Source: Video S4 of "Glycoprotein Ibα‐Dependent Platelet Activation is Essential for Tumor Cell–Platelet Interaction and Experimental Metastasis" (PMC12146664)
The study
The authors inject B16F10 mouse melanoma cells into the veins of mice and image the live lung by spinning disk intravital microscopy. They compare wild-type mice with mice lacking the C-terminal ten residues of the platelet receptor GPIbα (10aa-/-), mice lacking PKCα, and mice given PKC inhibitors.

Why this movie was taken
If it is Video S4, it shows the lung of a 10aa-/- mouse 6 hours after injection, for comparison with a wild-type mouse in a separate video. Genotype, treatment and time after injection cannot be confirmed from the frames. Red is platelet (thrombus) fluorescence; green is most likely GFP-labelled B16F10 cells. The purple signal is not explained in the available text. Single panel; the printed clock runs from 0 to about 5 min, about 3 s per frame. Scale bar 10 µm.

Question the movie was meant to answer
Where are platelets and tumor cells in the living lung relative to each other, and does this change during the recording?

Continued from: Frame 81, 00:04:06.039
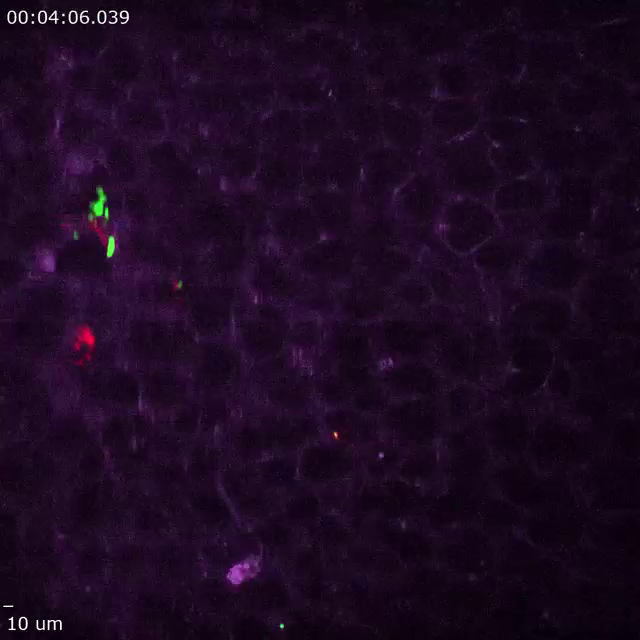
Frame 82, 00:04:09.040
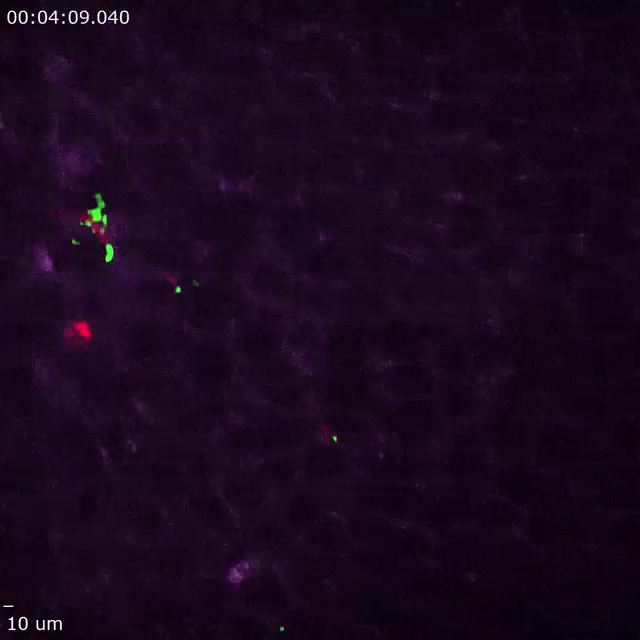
The tumor cells and platelets stay lodged while the lung moves back, within 3 s, to the phase that blurs most septa. The upper GFP-positive body keeps a shortened arm this time but gains small lobes at its base, with platelet signal among them, and the lower body curves along the airspace margin. This cut falls between the branched and compact views, as expected if breathing carries one irregular, fixed structure through the focal plane. Platelets still bridge the two bodies.

The fleck across the airspace margin and the tiny distant GFP spot both persist despite the blurred septa, so I tied them too closely to the sharp phase; their persistence strengthens the case that they are resident.

The nearer small site again shows two GFP spots, with a faint platelet strand reaching toward the brighter one. At the farther site the signals lie several micrometres apart, but they overlapped 3 s ago, so channel timing is likelier than detachment. The GFP-free aggregate returns to a bright cap over a dimmer body, without lasting growth.

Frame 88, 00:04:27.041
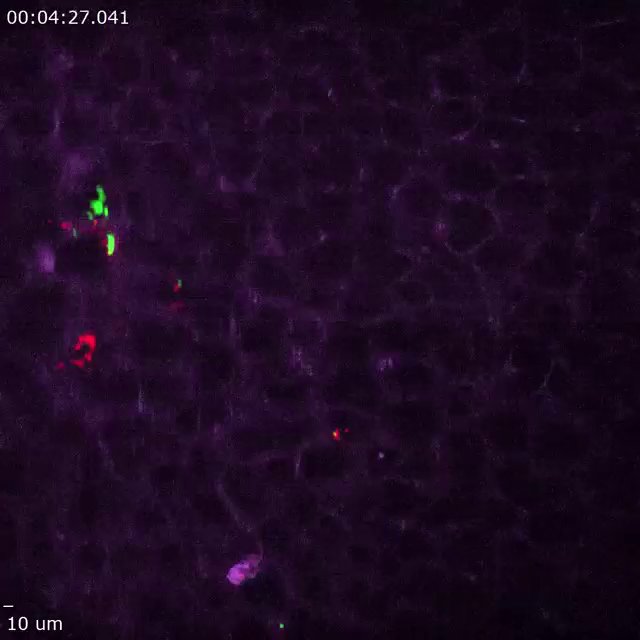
The tumor cells and platelets remain lodged for another 18 s while breathing brings different cuts of them into focus. The upper GFP-positive body nearly repeats its 4:09 shape at 4:15, is compact at 4:18 and 4:24, and stands upright above a rod-like lower body at 4:21 and now. Such alternation is too exact for crawling.

Platelet signal runs down the side of the lower body facing away from the airspace at 4:12, 4:18 and 4:24, and still edges it now. At 4:18 and 4:24 the nearer small site's GFP is also displaced 6–9 µm from its platelets, in the matching direction, so this strip again follows lung motion between channels and is not evidence of a deposit along the cell. A platelet patch across the airspace margin, near the GFP fleck, brightens now but was also there at 4:12, so it is probably not new recruitment.

At the nearer small site GFP touches or overlaps platelets, at the farther one it alternates between lying apart and overlapping, and the dim patch near the closer one returns. The GFP-free aggregate shows the same broken ring with a short tail at 4:12 and now, and a cap in between, with no lasting growth or shedding.

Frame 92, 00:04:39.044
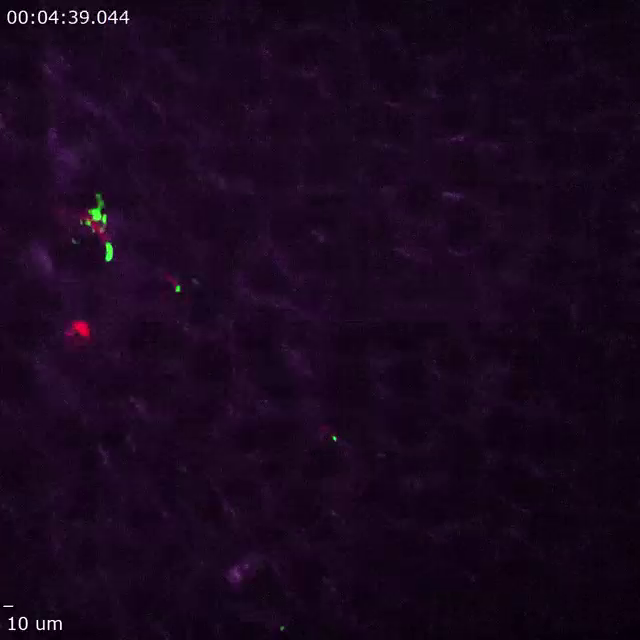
The tumor cells and platelets remain lodged, and breathing still accounts for their changes. The upper GFP-positive body shows matching branched shapes at 4:30 and 4:36, a compact one at 4:33, and now has its arm with platelets among its basal lobes, much as at 4:09. Platelets bridge it to the top of the lower body in these branched views.

At 4:33 GFP lies on one side of the platelets at both small sites; now it lies on the opposite side at both. Sites roughly 200 µm apart would hardly swap sides together by cell movement, so the lung probably moved between channel exposures. The lower body follows the same pattern: platelets lie over and alongside it at 4:33 but between the two bodies now. The signal along its side is therefore probably the bridging strand, displaced.

The patch near the GFP fleck dims again, so it was not recruitment. The GFP-free aggregate goes from broken ring to cap without lasting growth.

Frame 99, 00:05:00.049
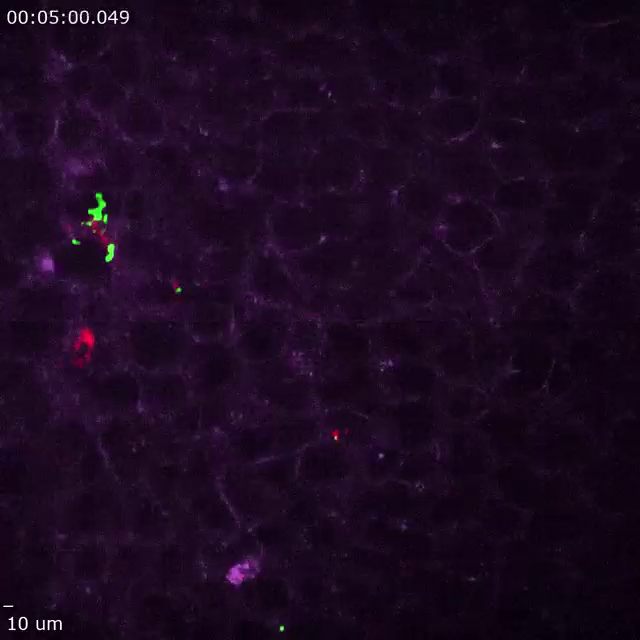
The tumor cells and platelets end the five minutes lodged at the sites where they began, with no lasting platelet recruitment, detachment or clot growth. One lasting change stands: the lower GFP body, a hook about 18 µm across in the first minute, is still a rod 8–10 µm wide in the matching views now, while the upper body keeps its branches. It changed shape in place, between about 1:12 and 2:09, by reshaping, slipping in its vessel or local tilting of the wall.

The faster changes are breathing. The upper body is compact at 4:42 and 4:57, and branched 3 s later both times; the lower one likewise goes from a boxy outline to a rod.

At 4:42 and 4:57, platelets lie over and along the outer side of the lower body, while GFP sits on the same side of the platelets at both small sites. By 5:00 the platelets again bridge the two larger bodies, and GFP touches platelets at both small sites. This common shift supports motion between channels, so close association is secure, but cell-to-cell contact is not. The GFP fleck brightens, within its usual variation.

The GFP-free aggregate ends as a broken ring, consistent with a lasting hollow platelet mass. Five minutes at this stage shows persistence, not how these deposits formed or whether the tail deletion affected them.

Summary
Melanoma cells arriving by vein can lodge in narrow lung capillaries. Other work shows that platelets gather on such cells, sheltering them [PMC11025228] and helping them leave the vessel. Here, GFP-positive tumor material and platelets stay at the same sites from 0:00 to 5:00. Platelets repeatedly bridge two larger GFP bodies beside an airspace and lie at or near two small GFP sites. A separate platelet aggregate, about 90 µm from the lower body, shows no GFP.

The upper body alternates between branched or elongated (2:48, 5:00) and compact (3:42, 4:03) shapes, often within 3 s. These shapes recur too exactly for crawling, so breathing is probably carrying it through the focal plane. The GFP-free aggregate likewise alternates between a broken ring and a cap. The lower body is the exception: in views where the upper body matches, it changes once and lastingly, from a hook about 18 µm across (0:09–0:51) to a rod 7–10 µm wide (2:09–5:00). I see no lasting platelet recruitment, shedding, detachment or clot growth. That fits wedged or adherent cells with stable deposits, at least one of which may still reshape in place.

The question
The movie answers it partly. Platelets lie within micrometres of most GFP-positive material: between the two larger bodies and at both small sites (0:00, 2:48, 5:00). The association is incomplete, since the large aggregate lacks visible GFP and the tiny distant GFP spot has no clear platelets. Signals overlap or separate by several micrometres between frames, but these changes reverse, and the two small sites, roughly 200 µm apart, shift together (4:33, 4:39), pointing to motion between channel exposures. Platelet signal along the outer side of the lower body follows the same shift, so it is not evidence of a deposit there. The platelet strand still joins the two bodies after the lower one changes shape. Neighbourhoods are therefore stable, while direct contact is unresolved. Genotype, time after injection and any effect of the GPIbα tail cannot be judged from this movie alone.

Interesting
1. The lower GFP body loses its hook between about 1:12 and 2:09, while the upper body and the septa stay in register. It could be a cell withdrawing a process, slipping within a septal capillary, or a local tilt of the wall. I am confident of the lasting change but not of its cause. Gated z-stacks with a plasma tracer would separate these.

2. The GFP-free aggregate looks hollow (2:48, 4:03, 5:00). It could be platelets around a residual lumen, an unlabelled cell, or a tumor cell that died or lost GFP. I am fairly confident of the hollow, but not of its cause. Leukocyte and endothelial labels, and later tumor-antigen staining, would test this.

3. The small GFP sites, only several micrometres across, keep platelets nearby. They may be shed tumor fragments, which other work has described in lung, or tips of cells out of plane. My confidence is low. Volume imaging with nuclear and membrane labels would distinguish them.

4. A cell-sized body stays bright in the unidentified channel and carries a faint speck of platelet signal, but no clear GFP. It could be a phagocyte holding debris, or simply autofluorescent. Macrophage labels and uninjected controls could test this.

